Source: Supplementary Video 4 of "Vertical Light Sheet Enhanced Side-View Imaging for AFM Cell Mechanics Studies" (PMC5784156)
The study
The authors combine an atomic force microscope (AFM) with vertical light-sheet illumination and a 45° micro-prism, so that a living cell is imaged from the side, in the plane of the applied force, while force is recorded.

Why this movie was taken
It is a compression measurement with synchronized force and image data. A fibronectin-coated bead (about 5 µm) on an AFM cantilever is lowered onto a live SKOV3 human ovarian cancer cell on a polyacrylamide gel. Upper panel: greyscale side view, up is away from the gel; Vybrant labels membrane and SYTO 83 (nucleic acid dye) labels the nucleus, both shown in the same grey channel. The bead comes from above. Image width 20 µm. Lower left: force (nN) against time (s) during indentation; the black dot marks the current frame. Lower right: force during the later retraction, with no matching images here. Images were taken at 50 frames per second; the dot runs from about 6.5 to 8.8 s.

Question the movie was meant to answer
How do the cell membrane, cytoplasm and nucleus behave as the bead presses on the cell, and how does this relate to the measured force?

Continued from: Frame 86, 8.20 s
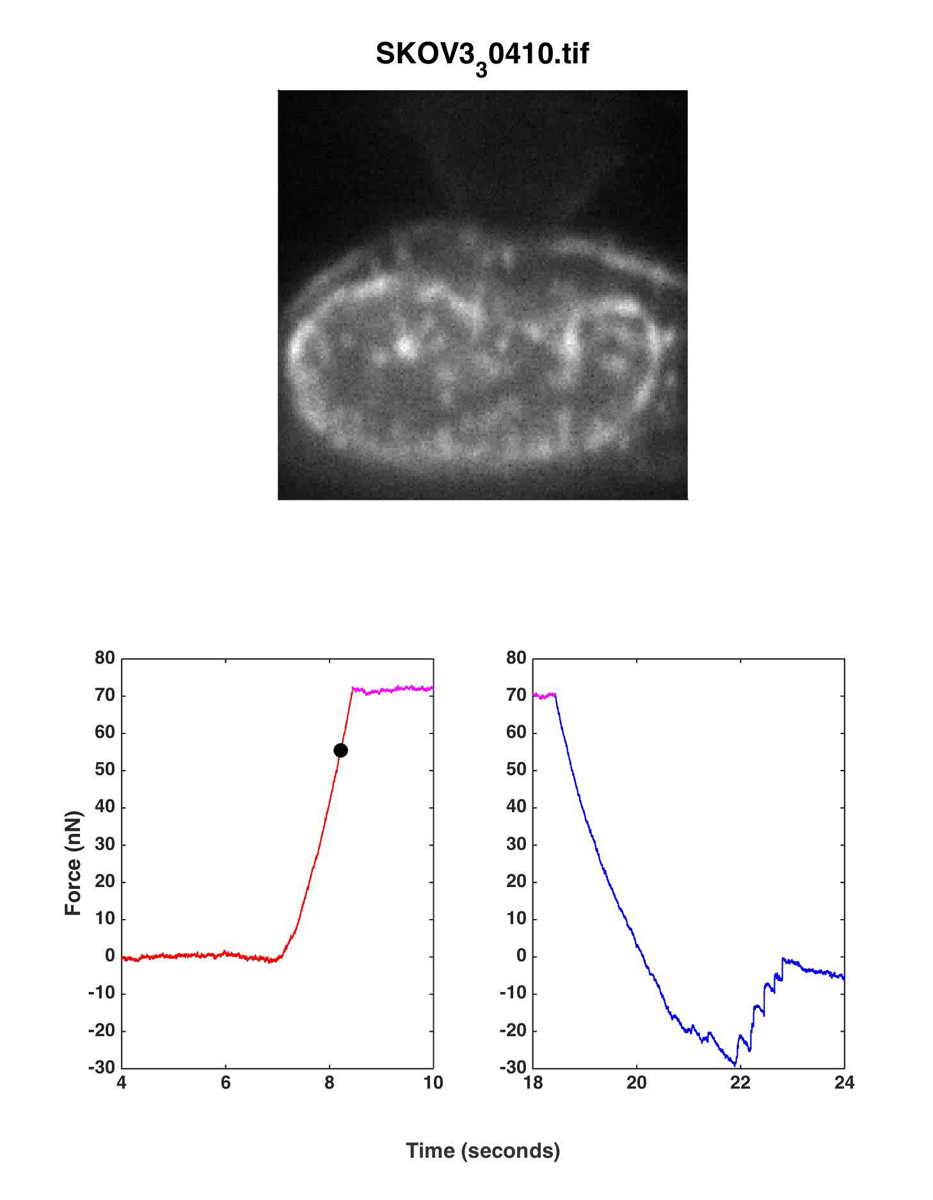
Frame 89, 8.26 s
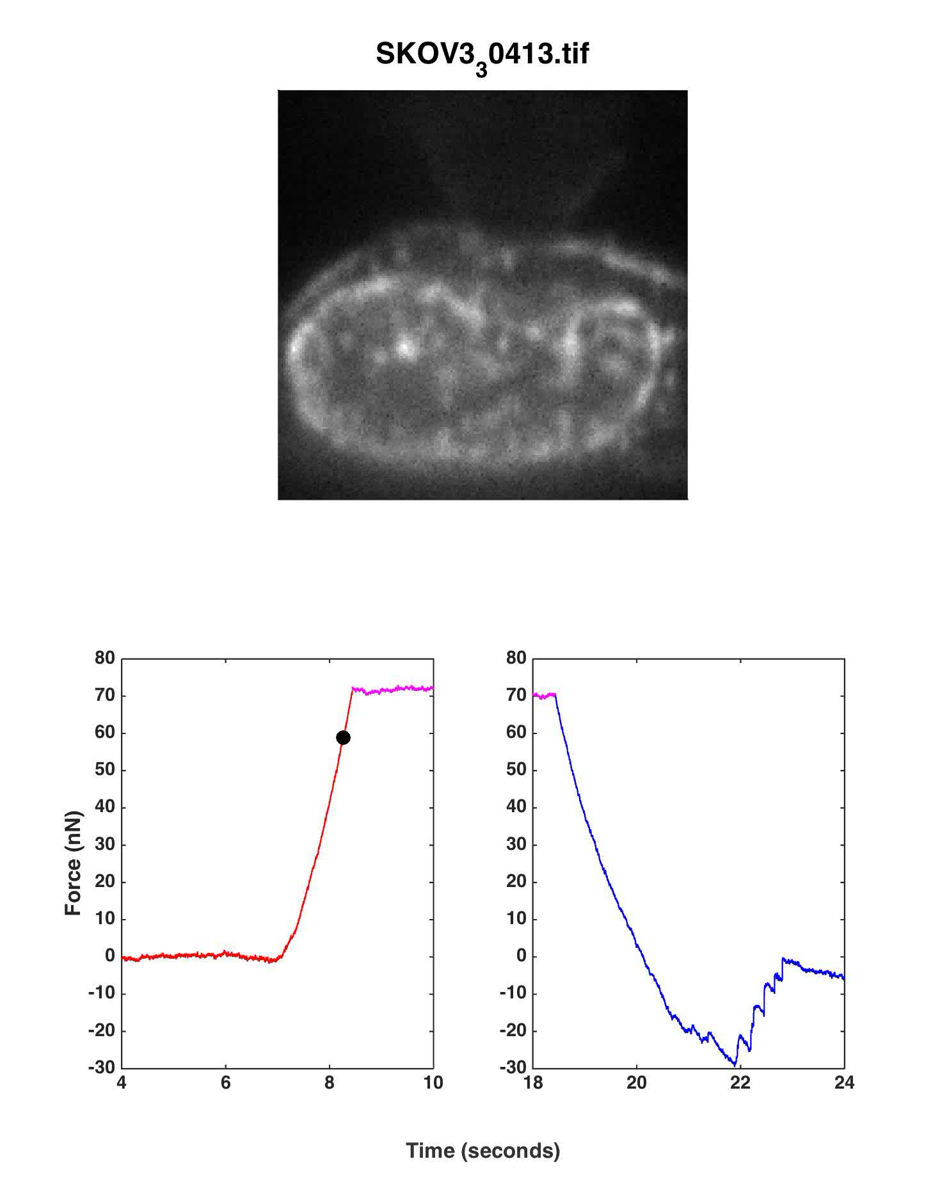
The SKOV3 cell takes up about 3-4 nN more in 60 ms, while its nucleus and surface go on yielding at an even pace. The puncta under the bead sink by 0.08-0.1 µm and the nuclear rim and fold by 0.03-0.04 µm. The basal side yields too, slightly: the lower rim has sunk since contact by about 0.1-0.15 µm under the main body and nearly 0.3 µm under the small lobe, through compression of basal cytoplasm, of the gel, or of both. Because the lobe's top has sunk only about 0.35 µm, the lobe is mainly carried down and outward, while the main body beside the fold is squeezed.

Force rises smoothly from about 55-56 to 59 nN, close to 60 nN/s; averaged since 7.98 s, the rate is about 65 nN/s. The resistance is thus not stiffening abruptly, as sudden contact with a much harder nucleus might make it do. Relaxing cortex, draining cytoplasm or cantilever bending that slows indentation could each help hold the slope down. There is still no force drop to suggest rupture or slip.

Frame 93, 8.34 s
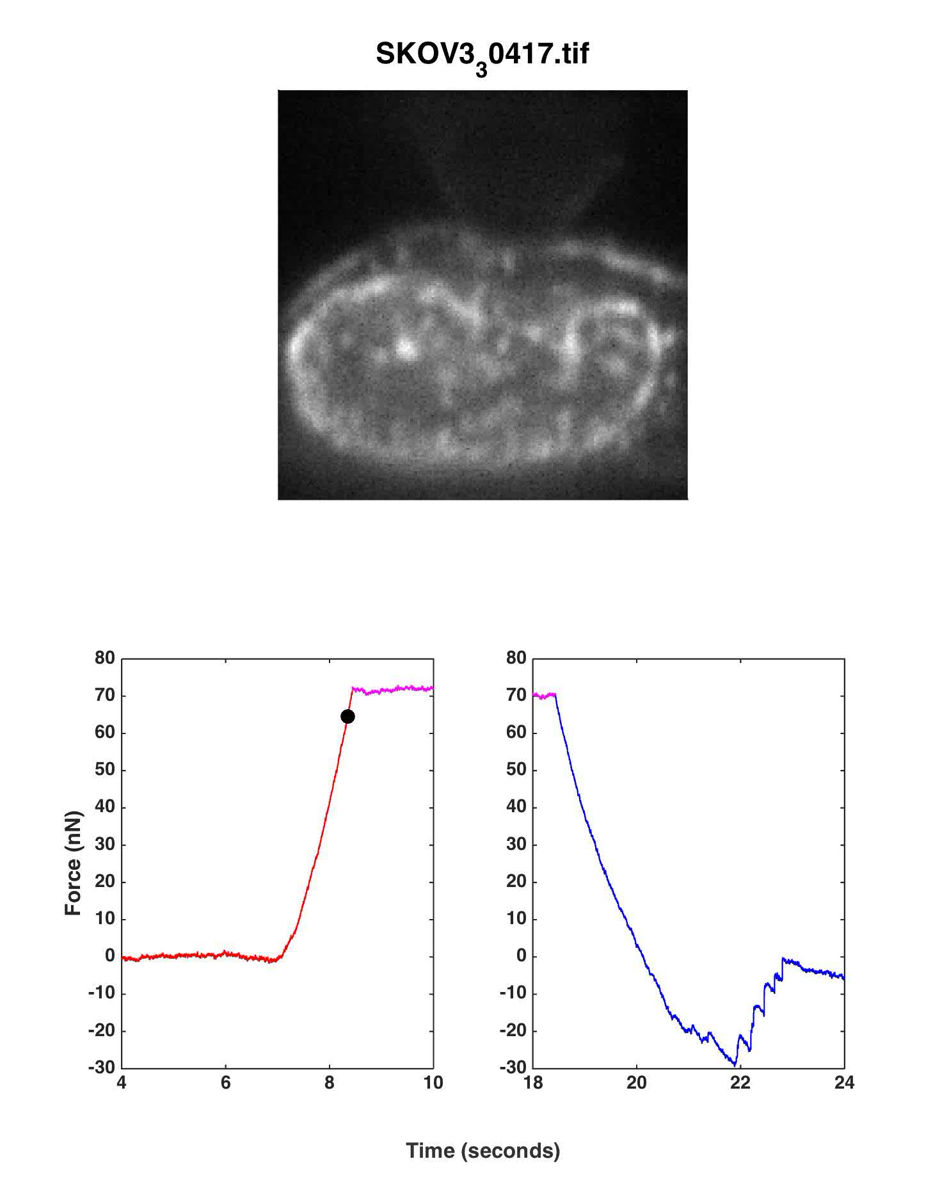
The SKOV3 cell takes up about 5-6 nN more in 80 ms as the same slow deformation continues. Force climbs smoothly from about 59 to 64-65 nN, roughly 65-70 nN/s and in line with the recent average, with no drop to suggest cortical rupture or slip. The puncta beneath the bead sink by about 0.1 µm and the nuclear rim and fold floor by 0.05-0.06 µm.

The nuclear fold offers a further test, because the bead presses almost directly above it. Cytoplasm wedged down into that crease might pry the small lobe away from the main body, whereas load falling on both shoulders might close it. The first has happened, modestly: since contact the two walls have moved apart by about 0.27 µm, the main-body wall shifting one way and the lobe wall the other, although little of this falls within the present step. The floor has also sunk by about 0.7 µm, more than either shoulder, so the crease deepens as it opens. Pressure in the cytoplasmic pocket could do this, but so could general sideways spreading of a squeezed nucleus, which is about 0.3 µm wider in this plane; the images cannot separate these.

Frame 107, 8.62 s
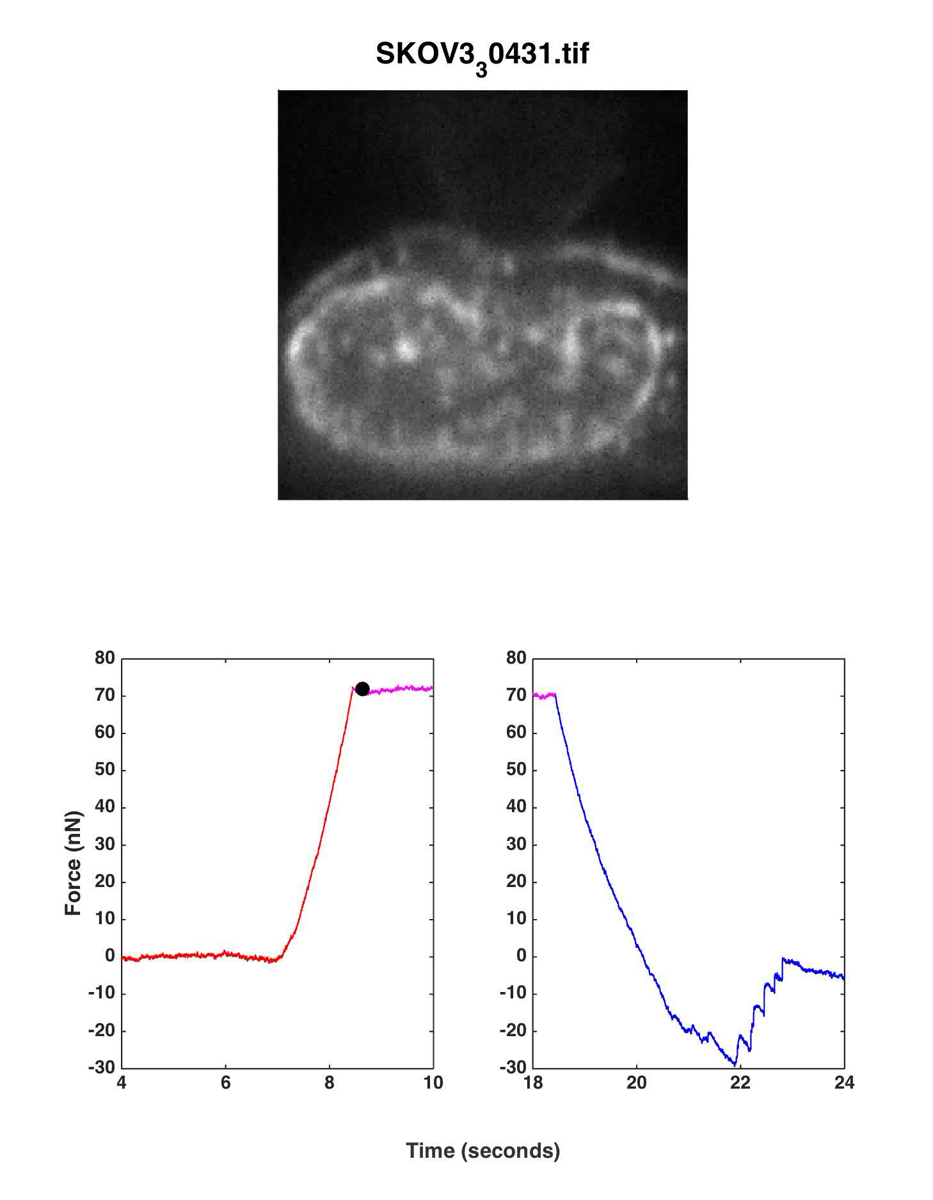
The SKOV3 cell passes from being loaded to being held: force finishes its climb from about 64-65 to 72 nN by roughly 8.44 s, then stays within about 1 nN. The load is now about 73 nN above the contact baseline. Until then the nucleus kept yielding, and it is now nearly 0.5 µm shorter than at contact, about 5%, and 0.3 µm wider. Once the climb ends, its descent slows sharply but does not stop at once: the puncta sink about 0.03-0.05 µm more by 8.62 s and the nuclear rim and fold about 0.02 µm.

At fixed indentation, other cells usually lose a clear fraction of force within the first second as cytoplasm drains and the cortex relaxes. This plateau hardly decays, even out to 18 s. The small continued sinking at steady force is creep, as expected if the cantilever is under force feedback and the cell relaxes beneath it. A soft cantilever held at fixed height could also do this in part. Its fading within about 0.2 s fits fluid redistribution, for which about 0.2 s is estimated in HeLa cells (PMC13008352). The long hold also gives integrins time to bind fibronectin, consistent with the stepwise, roughly −29 nN adhesion on retraction.

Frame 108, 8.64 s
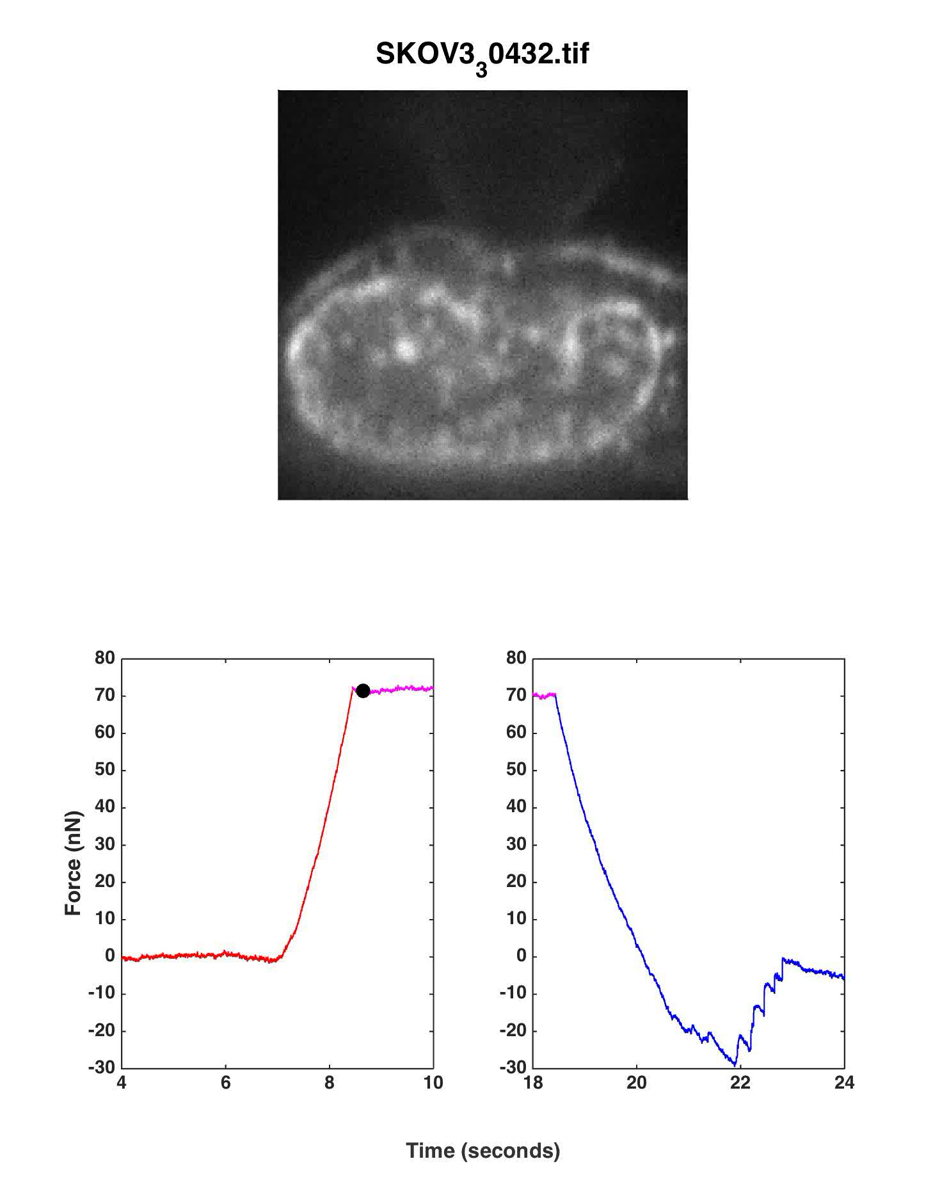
The SKOV3 cell simply holds the load, with no visible change over 20 ms. Force stays near 71-72 nN. The flank membranes, the puncta under the bead, the nuclear rim, fold, lobe and internal spots, and the basal boundary all keep their positions within frame-to-frame flicker. A slightly brighter interior is shared across the cell, so it does not indicate a change in nucleus or cytoplasm.

With force steady, cortex, cytoplasm, nucleus and gel together must balance the bead, but this does not mean each layer has stopped relaxing. As cytoplasm drains or cortical crosslinks let go, load could shift from fluid pressure to the cytoskeleton and nucleus without altering the total. In other cells such creep at constant load runs over tenths of a second to many seconds, so only a few nanometres to tens of nanometres would be expected here, far below what the optics resolve. This interval therefore cannot tell a force-controlled hold with slow sinking from a truly static one.

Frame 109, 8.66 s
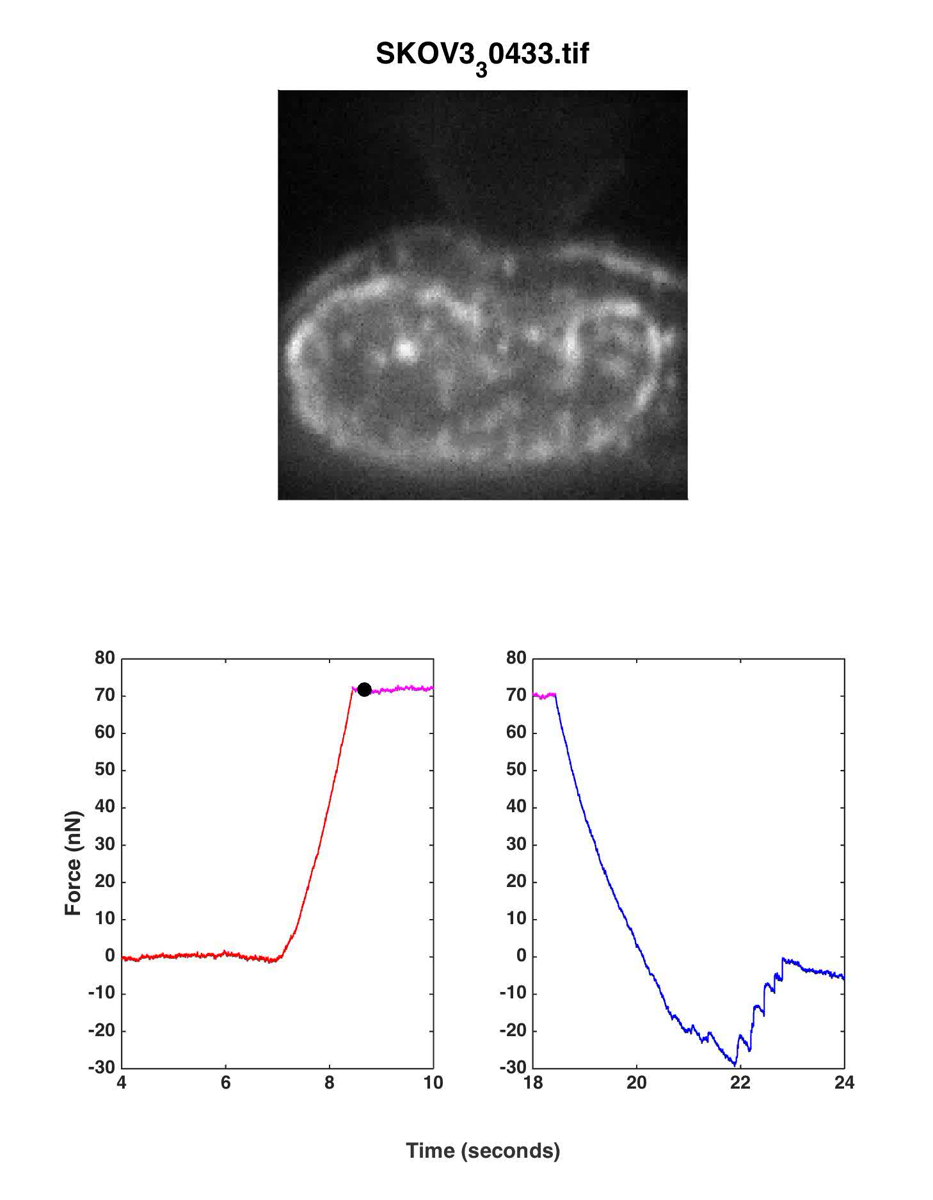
The SKOV3 cell keeps holding the load in mechanical balance, with no resolvable change over 20 ms. Force stays near 72 nN, and the flank membranes, the puncta beside and beneath the bead, the nuclear rim, fold and internal spots, and the basal boundary all hold their positions. The interior is dimmer again throughout the cell, so the brightening at 8.64 s was only flicker.

The nucleus keeps its rounded main body, separate small lobe and open fold under nearly full load, but it is not undeformed: about 5% of its height has been lost in this plane and its width has grown by almost 2%, so it is flattened rather than collapsed. Roughly 3 µm of cytoplasm still separates the apical membrane from the nuclear shoulders, so the bead is not pinching the nucleus directly against the cell surface. Its load must therefore pass through this layer, probably as fluid pressure together with stress in the cytoskeletal network, neither of which is labelled. Widening out of the plane is likely but cannot be seen here.

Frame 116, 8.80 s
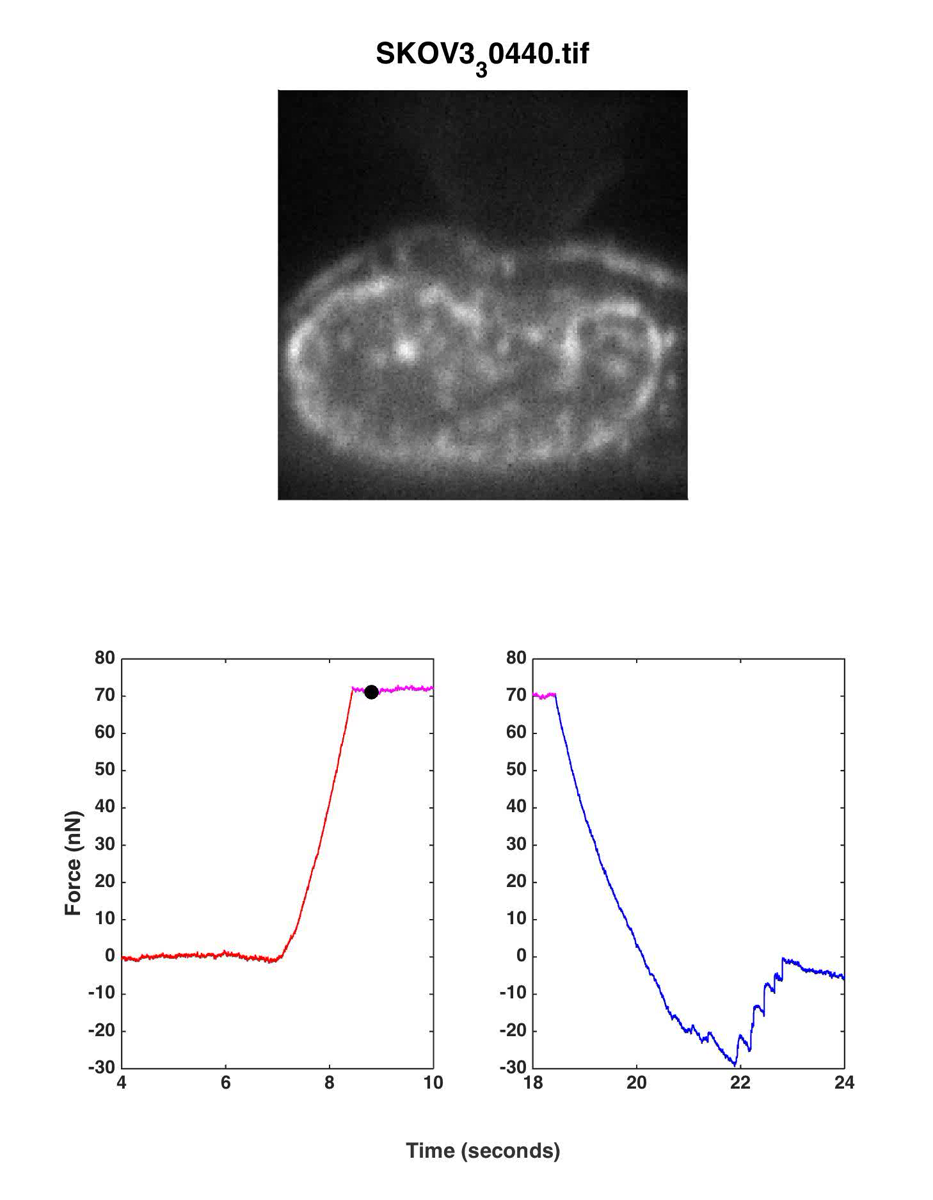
The SKOV3 cell stays in mechanical balance under the bead, with a slight sag in load and the start of a recovery. Force slips from about 72 to 71 nN by 8.70 s, stays there, then edges up by 8.80 s; the plotted trace later returns to about 72 nN. The puncta and nuclear rim sink by only 0.01-0.02 µm, so the creep that followed loading has nearly ended, and the flanks, fold and basal boundary hold.

If real, the dip fits stress relaxation as cytoplasm drains and cortical crosslinks slip. Passive relaxation at fixed indentation would not restore the load, so the recovery favours feedback pressing the bead slightly deeper. Active actomyosin pushback is possible but usually takes longer. However, 1 nN is within the baseline wander, so drift could explain both.

Overall, this cell carries about 73 nN with its membrane pressed down by about 2 µm under the bead. The cytoplasm between puncta and fold is nearly 1 µm thinner, and the nucleus is about 0.5 µm shorter and 0.3 µm wider, with its fold opened by about 0.3 µm. The nucleus is clearly loaded, although its share of the force remains unresolved.

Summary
An SKOV3 cell resists a pressing bead through its cortex, cytoplasm, nucleus and supporting gel, which deform together almost from first contact. The cell was unloaded at 6.50 s, and force rose from about 7.0 s. It first grew at about 25 nN/s, while the bead advanced some 0.6 µm but the puncta beneath the membrane sank by only 0.15 µm. Near 7.35 s, at about 8 nN, the rate doubled to 50 nN/s. Force then climbed smoothly, steepening to about 65-75 nN/s, reached 72 nN by 8.44 s and held to 8.80 s with only slight creep.

By 8.80 s the membrane under the bead lies about 2 µm lower than at rest. The upper nuclear rim has descended by about 0.67 µm beside the fold and 0.43 µm over the small lobe. The lower rim has sunk less, 0.12-0.18 µm under the main body and 0.35 µm under the lobe. The main body is thus about 0.5 µm (5%) shorter, and the nucleus 0.3 µm (2%) wider in this plane. I saw no rupture or large bleb.

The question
This movie answers it partly. The membrane stays visibly continuous beside the bead and dimples under it (6.50, 7.98, 8.26, 8.80 s). Cytoplasm between dimple and nuclear fold thins by about 1.3 µm, and its puncta sink with the membrane. The nucleus is already displaced at 7.18 s (about 4 nN of load) and measurably flattened by 7.46 s (14 nN), although the bead never touches it. Its loss of height then grows almost in proportion to force, by roughly 0.6-0.7 µm per 100 nN. The one clear break in the force curve, near 7.35 s, follows the first nuclear movement, so it is not first nuclear loading; a soft surface layer being compressed is a likelier cause, but a guess. The nucleus's share of the force and the stiffness of each layer remain unresolved, because only one plane is seen and displacement is not force.

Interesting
First, the nuclear fold sits beneath the bead. Its floor sinks by about 0.75 µm, slightly more than the main-body shoulder, and its walls move apart by about 0.3 µm. The fold may act as a hinge, letting the nucleus deform with little lamina stretch. The opening is measured, the hinge is a guess; image labelled lamin A/C in 3D, comparing folded and smooth nuclei or lamin knockdown.

Second, the dimple is lopsided: a rounded shoulder remains beside the bead on the main-body side, about 0.9 µm above the dimple floor though lower than at rest, while the membrane over the small lobe sinks with a lobe that is carried down and outward more than compressed. Off-centre contact is the simplest cause; uneven cortical tension or displaced cytoplasm is possible. The asymmetry is clear, its cause is not. Re-indent at several positions, with labelled actin and blebbistatin.

Third, retraction reaches about −29 nN and then recovers in jumps of several nanonewtons. These are far above single-integrin strengths, suggesting clusters or membrane patches releasing together; a separate retraction recording in the same study shows similar steps. Adhesion is likely, integrin involvement uncertain. Test with uncoated beads, integrin-blocking antibody and varied hold times.

